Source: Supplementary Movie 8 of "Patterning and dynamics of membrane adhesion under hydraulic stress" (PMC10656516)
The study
The authors use cell-free giant lipid vesicles, stuck to each other or to a supported lipid bilayer by biotin-NeutrAvidin bonds, as a simple model of cell-cell adhesion. They raise the osmolyte concentration outside, which draws water out of the vesicles, and combine imaging with simulations to ask how water pressure affects membrane contacts.

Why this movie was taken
It follows the contact zone between two adhered vesicles at later stages after a 100 mM hyper-osmotic shock. The movie list gives 0.5 mol% biotinylated lipids; the figure that cites the movie gives 4 mol%, so the bond density is uncertain. Red is the lipid membrane (rhodamine-labelled lipid); green is NeutrAvidin (DyLight 488), which marks the bonds holding the membranes together. The single panel appears to be an oblique 3D view reconstructed from confocal stacks. There are 19 frames; the printed clock runs from 00:00 to 00:18, with units not stated, and the shock came before the first frame. Scale bar 20 µm.

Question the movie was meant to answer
What happens over time to the adhesion zone, its membranes and its bonds at later stages after an osmotic shock?

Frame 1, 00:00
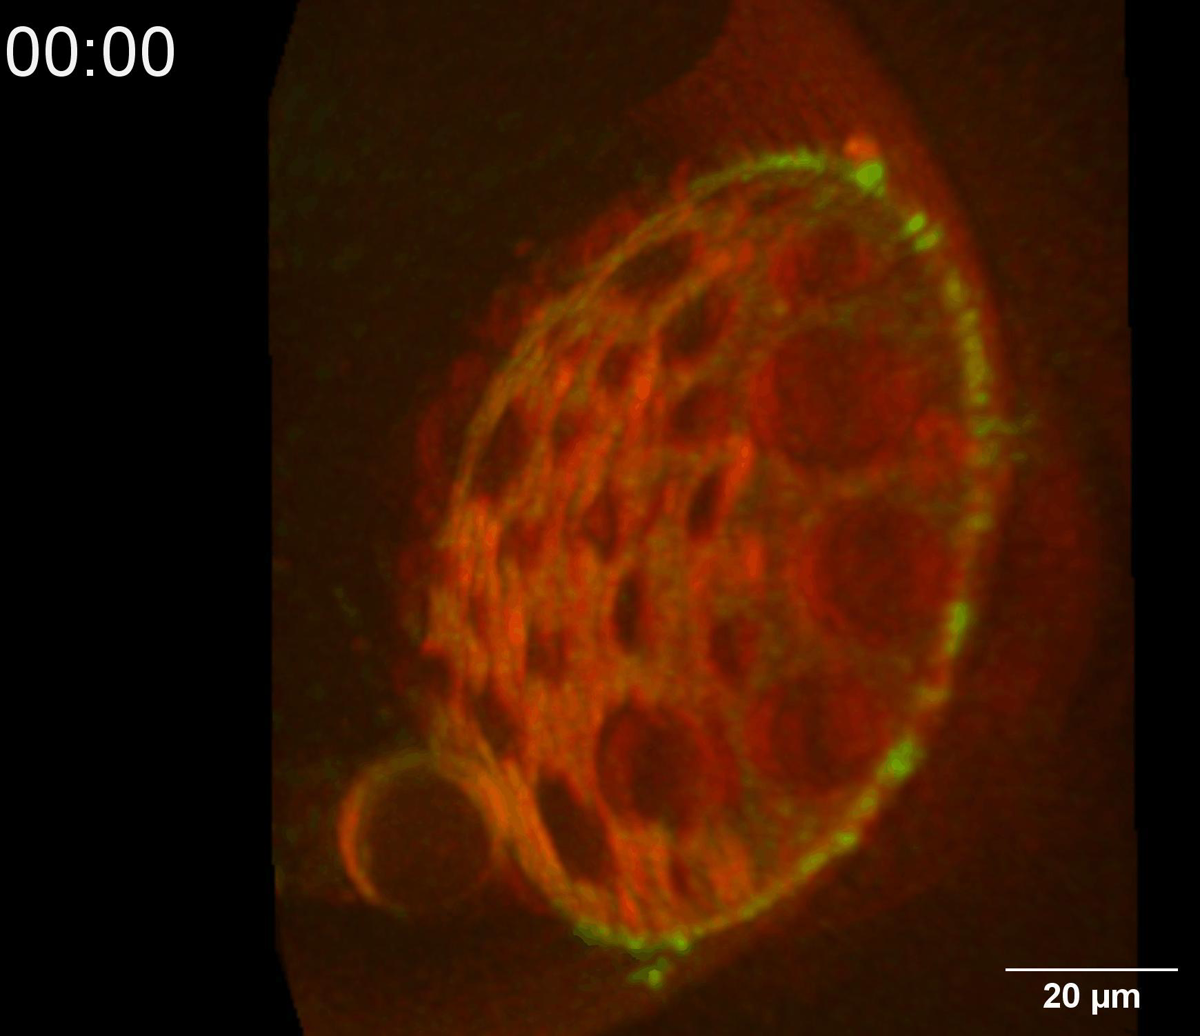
Two giant lipid vesicles are stuck together here as a cell-free model of a cell-cell contact, with no cytoskeleton or metabolism to intervene. NeutrAvidin bridges biotinylated lipids on the two facing membranes. Each bond is nearly unbreakable, but its lipid anchors should let it slide within a fluid membrane, so bonds can regroup without rupturing. At rest, such bonds would hold the membranes in a flat, close contact. The hyper-osmotic shock, already applied, draws water out of both vesicles. Water that crosses into the narrow cleft probably cannot drain quickly past the bonded rim, so pressure builds and pushes the membranes apart where bonds are sparse, while volume loss leaves slack membrane to bulge. The experiment asks how this pressurised contact evolves at later stages.

The contact is already far from uniform. Many rounded or elongated pockets, some more than 15 µm across, have low NeutrAvidin signal and lipid-marked borders, as expected for water-filled blisters between separated membranes. Between them, lipid and NeutrAvidin overlap in a connected web that probably still holds the vesicles together. NeutrAvidin is strongest in a patchy belt around much of the contact's edge, consistent with a bonded seal. The pockets' varied shapes partly reflect the oblique view, and one frame cannot show whether they are growing, merging or draining.

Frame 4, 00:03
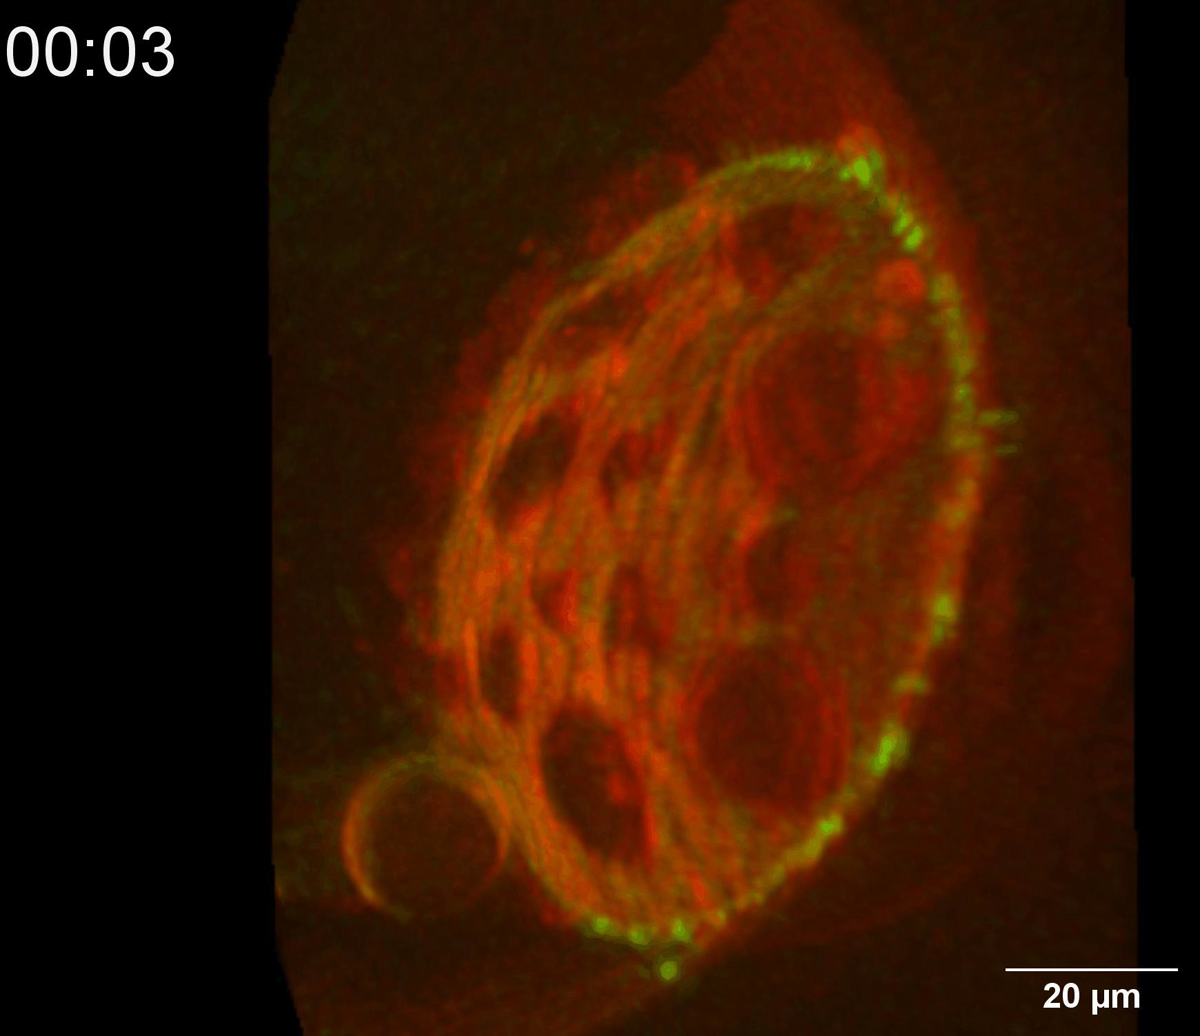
The contact is coarsening: trapped water is gathering into fewer, larger pockets while bonded membrane closes up between them. Near the small attached vesicle, two neighbouring pockets press together until only a thin lipid wall separates them, then appear as one larger pocket with a lipid-rich remnant inside, which suggests they fused. The small pockets in the middle of the contact have also become fewer. A large pocket beside the rim persists until 00:02; by 00:03 its place beside the belt is bonded membrane, and only a much smaller pocket remains further inside. Both neighbouring large pockets are bigger by then, the lower by about half and the upper by about a fifth, and their combined gain comes close to the area lost. The water therefore most likely passed to the neighbours rather than out past the rim, although areas are not volumes.

That fits hydraulic coarsening as modelled for embryonic lumens, where small cavities at higher Laplace pressure empty into larger ones (PMC8445475), with bonds probably sliding back into the vacated membrane. The NeutrAvidin belt persists, so the edge seal largely holds, although the contact is about 2 µm narrower, perhaps from continued deflation.

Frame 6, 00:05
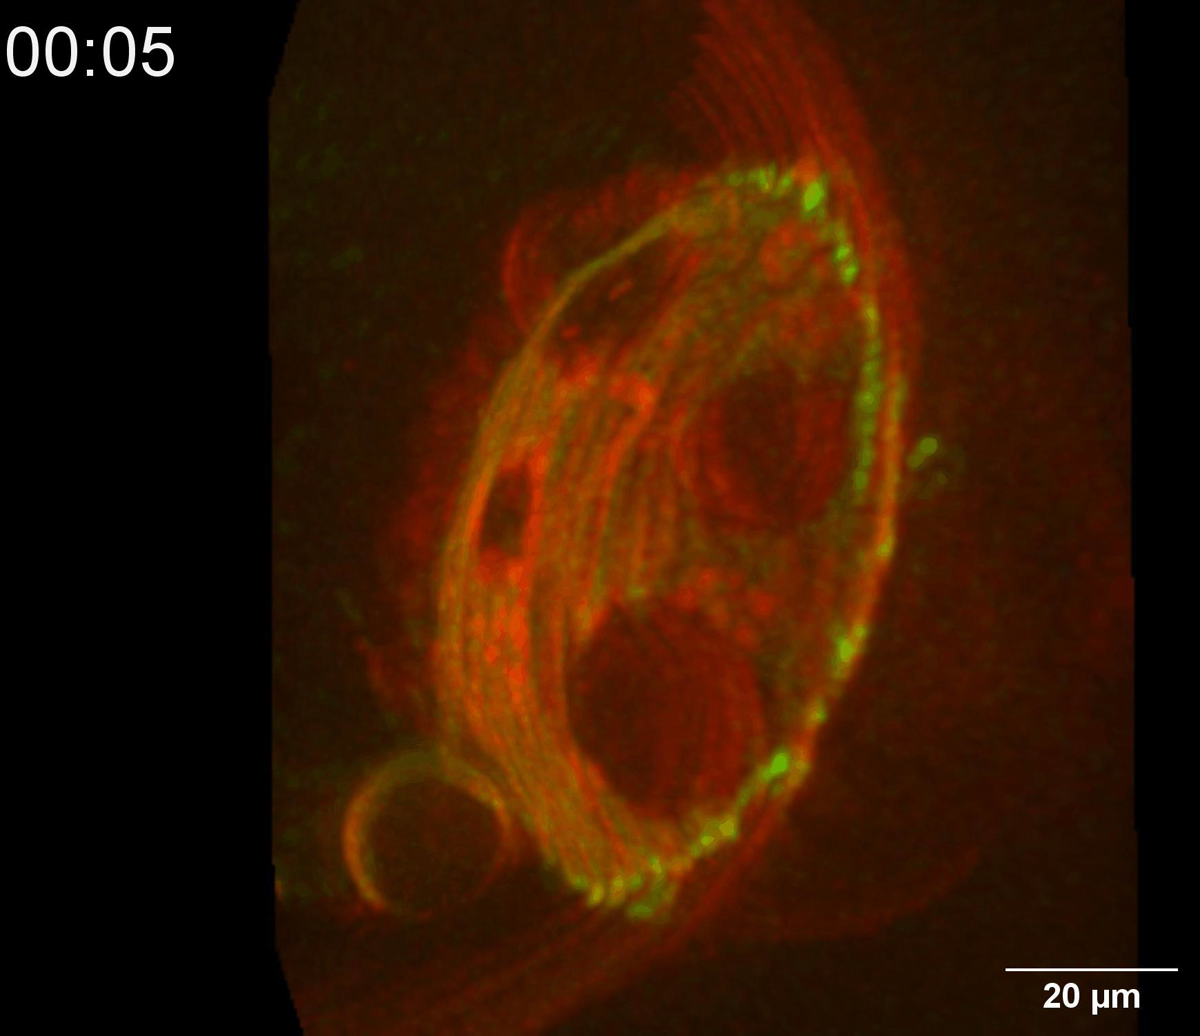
Coarsening speeds up, and trapped water now sits mostly in two large pockets. The pocket near the small attached vesicle and its neighbour draw together until only a lipid wall separates them, and by 00:05 one pocket more than 20 µm across occupies their place, so they most likely fused. Most small pockets on the opposite side from the strongest NeutrAvidin belt close, leaving bonded membrane with lipid-bright patches. Those patches lack matching NeutrAvidin gain, so they are probably slack membrane from collapsed blisters, folded or budded rather than newly bonded.

Not every small pocket shrinks: one against the upper rim enlarges, and a lipid dome spanning about the same length rises beside it, crossed in this view by the thin bonded strip at the rim. The dome is probably the pocket's own roof bulging into one vesicle, seen past the rim because the contact is viewed obliquely. This would be the start of budding, in which a blister stores water and slack membrane above a limited footprint, not a leak through the seal.

The contact narrows by roughly 10 µm in this view, mostly from the NeutrAvidin-rich side, while the small vesicle stays put. Continued deflation or inward-sliding bonds could explain this, though tilting would also foreshorten the contact.

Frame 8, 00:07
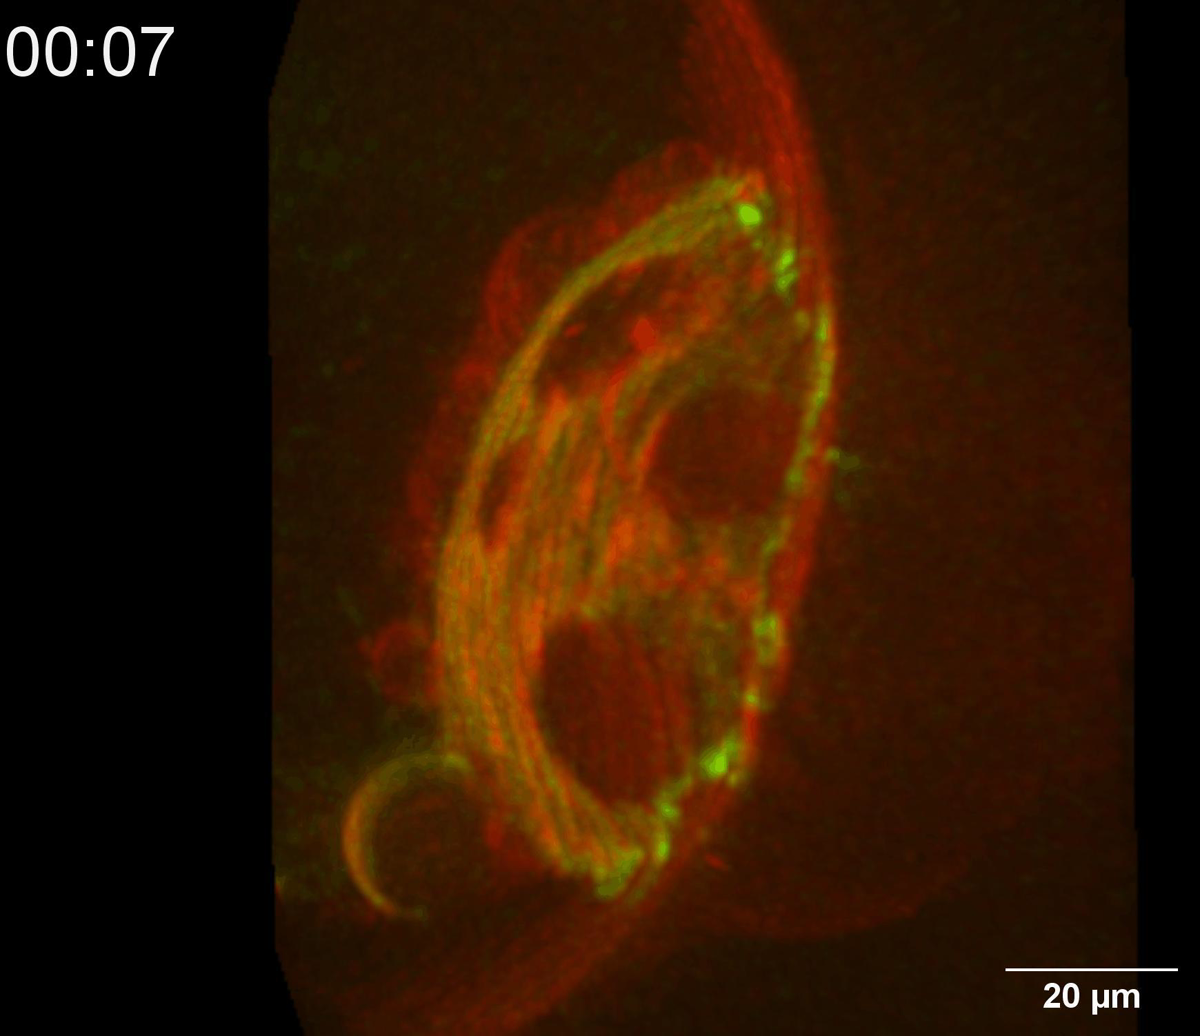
The contact keeps shrinking while its trapped water persists in three main pockets, so coarsening has slowed and deflation or reshaping now probably dominates. The NeutrAvidin-rich edge moves inward another 9-10 µm, and the adjoining vesicle membrane and a NeutrAvidin speck just outside travel with it. This favours bodily movement of the rim, by vesicle shrinkage or tilting, over bonds simply sliding inward along a stationary membrane.

The upper-rim pocket stays open beneath its domed lipid roof, and the bonded strip beside it thickens, so the rim there holds. The pocket nearest the small vesicle narrows from about 22 to 17 µm, only slightly more in proportion than the contact itself (about 52 to 42 µm), so foreshortening could account for much of this. Patchy NeutrAvidin-bearing membrane now separates it from the belt, so bonds may be reclaiming its edge.

The small side pocket thins to a slit. Lipid-bright patches flare beside it, then fade, while a separate rounded lipid bulge, about 7 µm across, becomes clear beyond the rim nearer the small vesicle. It carries lipid but little NeutrAvidin, as a small blister budding out of the bonded sheet would.

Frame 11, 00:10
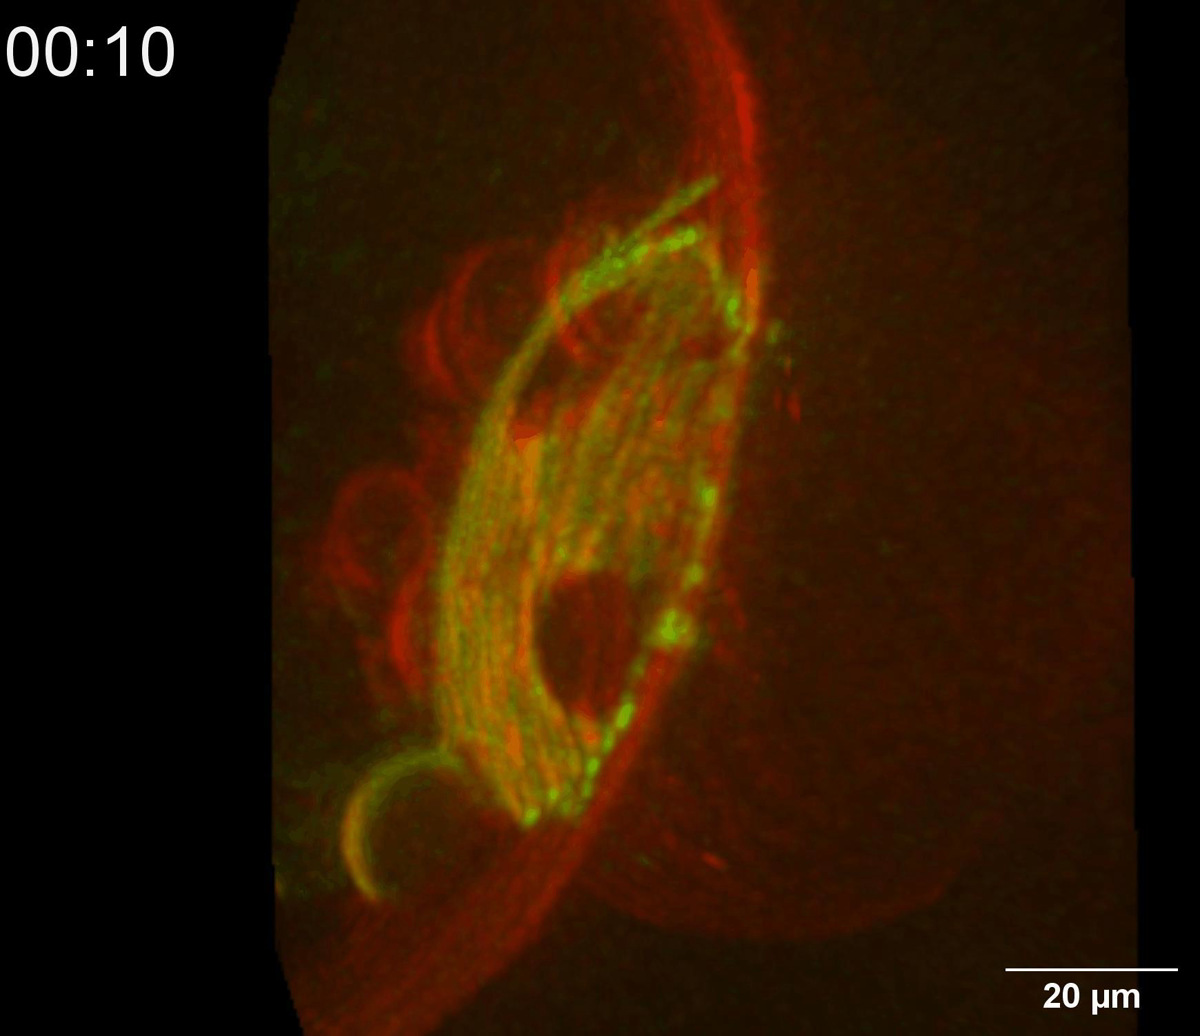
Blisters now bud as the contact shrinks: their footprints close while rounded, lipid-lined bodies stand out from the bonded sheet. The clearest case is the side slit. At 00:08 it is nearly shut and a lipid cup appears beside it, beyond the rim in this view; by 00:10 no gap remains and the cup is a round bud at least 10 µm wide, with little NeutrAvidin. Bonds have probably zipped the base shut while water and slack membrane stay in the bud. Theory predicts this shape, a sphere on a small neck, when a bilayer must store both volume and excess area (PMC4490354).

The pocket beside the NeutrAvidin-rich belt also collapses by 00:08, leaving a small remnant near the belt. Neither remaining large pocket grows in response. A curved lipid membrane appears across the upper-rim pocket in that same frame and looks like a second round bud by 00:09-00:10, so the collapsed blister may have budded too, though a leak or osmotic loss remains possible. The upper-rim pocket keeps its length while its own roof becomes rounder. The pocket nearest the small vesicle holds its size until 00:08, then narrows to about 10-12 µm.

The belt moves inward another 8-9 µm. NeutrAvidin brightens across the contact by about a third as its area falls by a similar fraction, as expected if retained bonds crowd together; in models, contacts with long-lived mobile bonds shrink and concentrate in this way (PMC9240675). The small vesicle's NeutrAvidin also brightens by about a fifth, so crowding is not the whole cause. At the upper end, a NeutrAvidin-bearing strand splits from the belt at 00:08, perhaps bonded membrane left behind.

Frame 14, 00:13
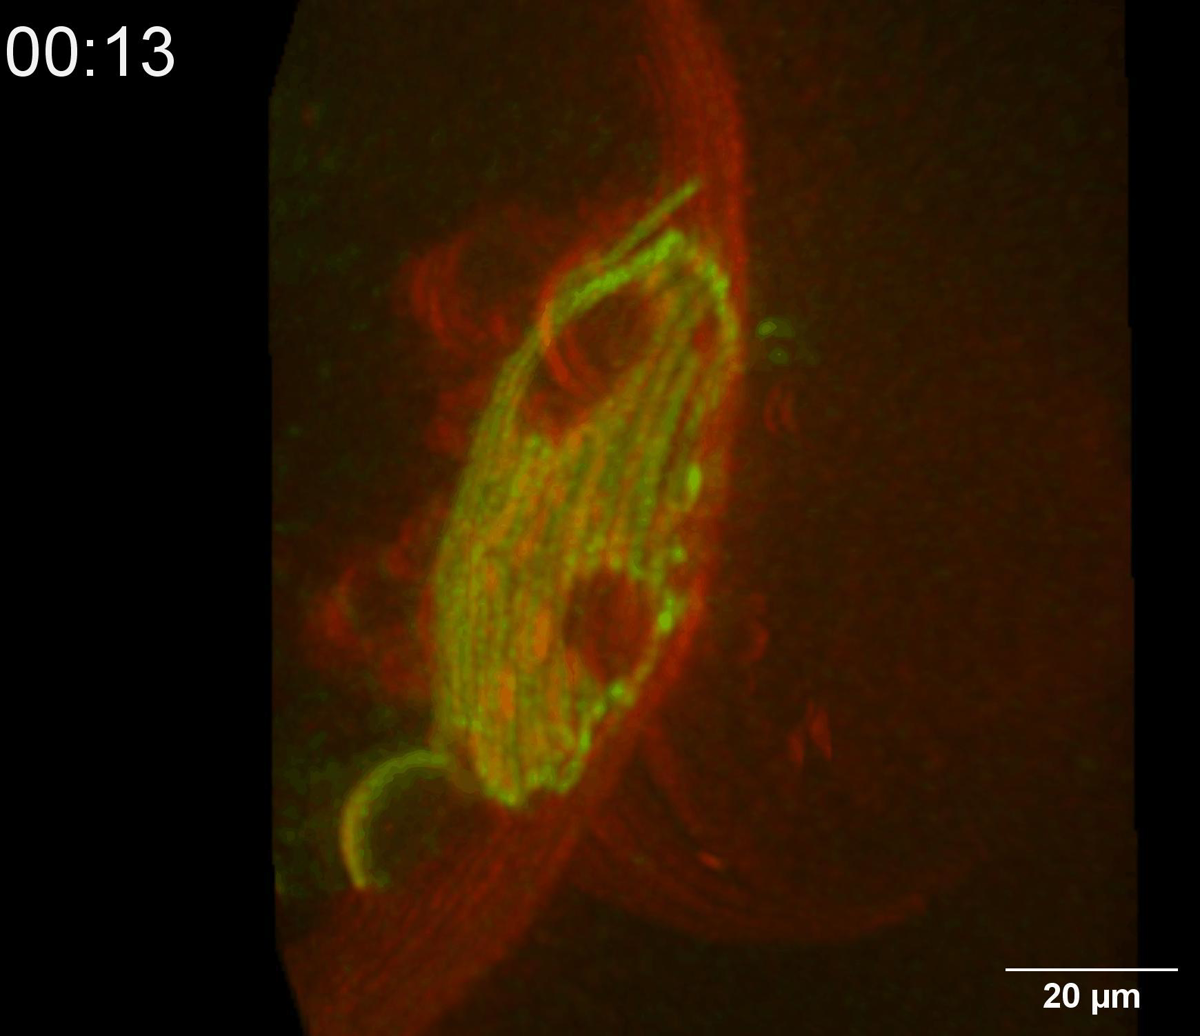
The contact settles, and its last two large pockets reshape slowly while buds turn over around it. The belt moves inward by only about 2 µm, against 8-9 µm before, and the contact barely narrows, so osmotic deflation is probably nearing balance. The area vacated by the collapsed pocket stays closed and rich in NeutrAvidin, so bonds appear to hold it shut.

The pocket nearest the small vesicle does not simply keep shrinking. It narrows to about 8 µm wide by 00:12, then rounds up to about 10 µm, still shorter than at 00:10. Tension or pressure may be reshaping it, or water may be returning; one view cannot measure its volume. At 00:11, while it is narrowing, an elongated lipid structure about 12 µm long appears just across the belt from it and is gone by 00:12, with loose lipid pieces nearby at 00:13. It may be a transient tubule or bud pinched off into the neighbouring vesicle, but its origin is not visible.

The upper-rim pocket opens slightly, and the curved membrane over it is a round, lipid-lined bud partly overlapping it. Specks outside the belt move less than 1 µm, too little to test how the rim moves. The buds beyond the opposite rim are round until 00:12, joined by a broad, low lipid bulge nearer the small vesicle, then turn irregular and dimmer at 00:13, perhaps by collapsing or moving out of the imaged volume.

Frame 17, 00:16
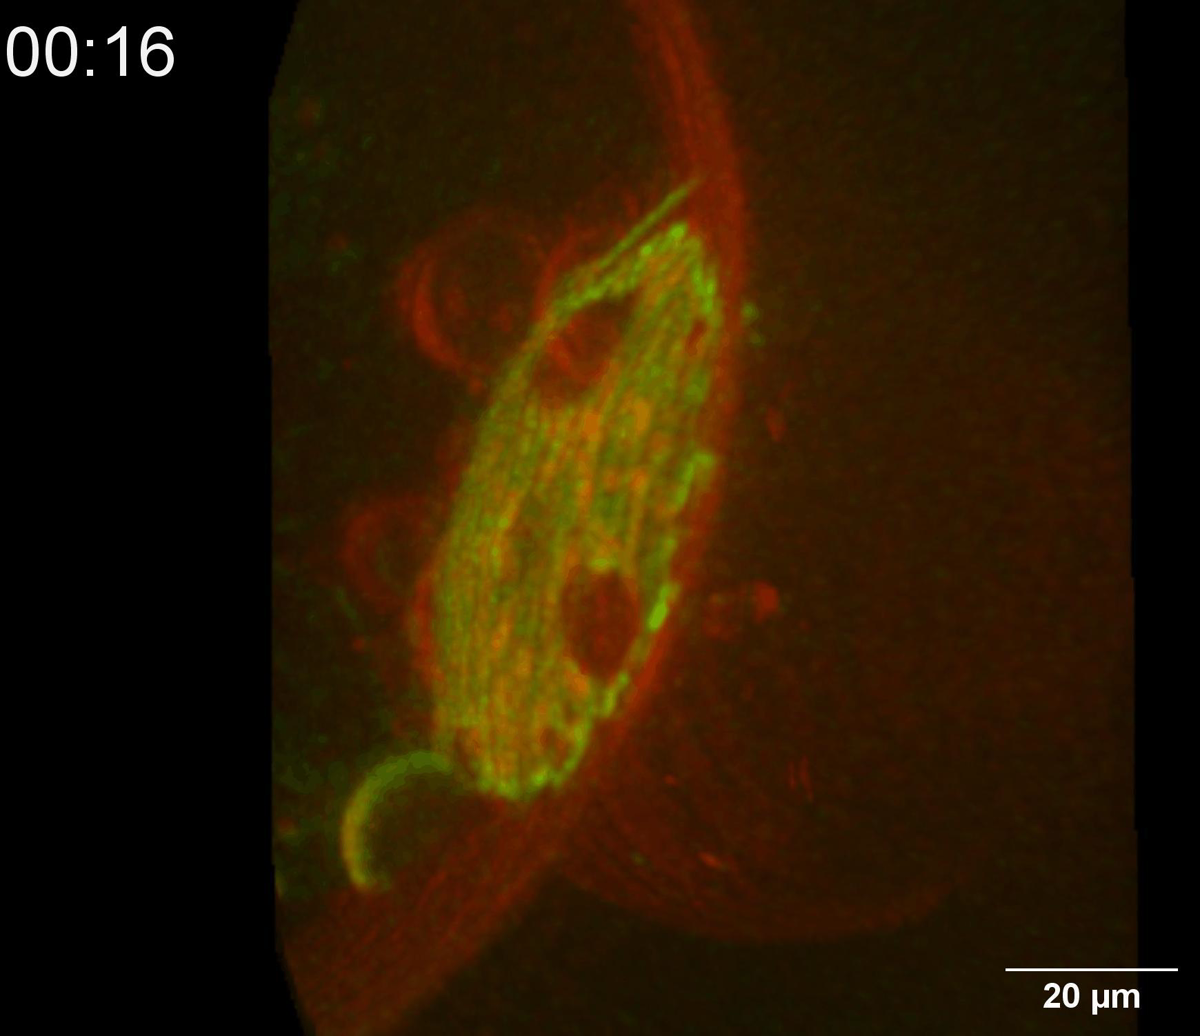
The contact is now drawing in the footprint of its upper-rim blister while its outline stays nearly fixed. That pocket shortens by about a quarter, from about 20 to 15 µm, mostly after 00:14, and NeutrAvidin-bearing membrane fills its vacated lower end, as expected if mobile bonds zip the membranes together behind a retreating edge. Over the same interval the lipid bulge beside it becomes a clear round bud, about 15 µm wide, by 00:14-00:15. A footprint that shrinks as its roof rounds up is what a narrowing bud neck would produce, so the water need not have left; one view cannot measure how much did. A second, slightly smaller round bud still overlaps the pocket in this view.

The pocket near the small vesicle holds at about 9 µm wide, so it gains no visible water from its neighbour. The belt retreats only about 1 µm, supporting near-balance of the osmotic deflation, and its NeutrAvidin remains beaded.

My suggestion that the outer bulges might have collapsed now looks wrong, at least for the upper one: slack membrane, and probably water, is still stored in buds outside the bonded sheet.

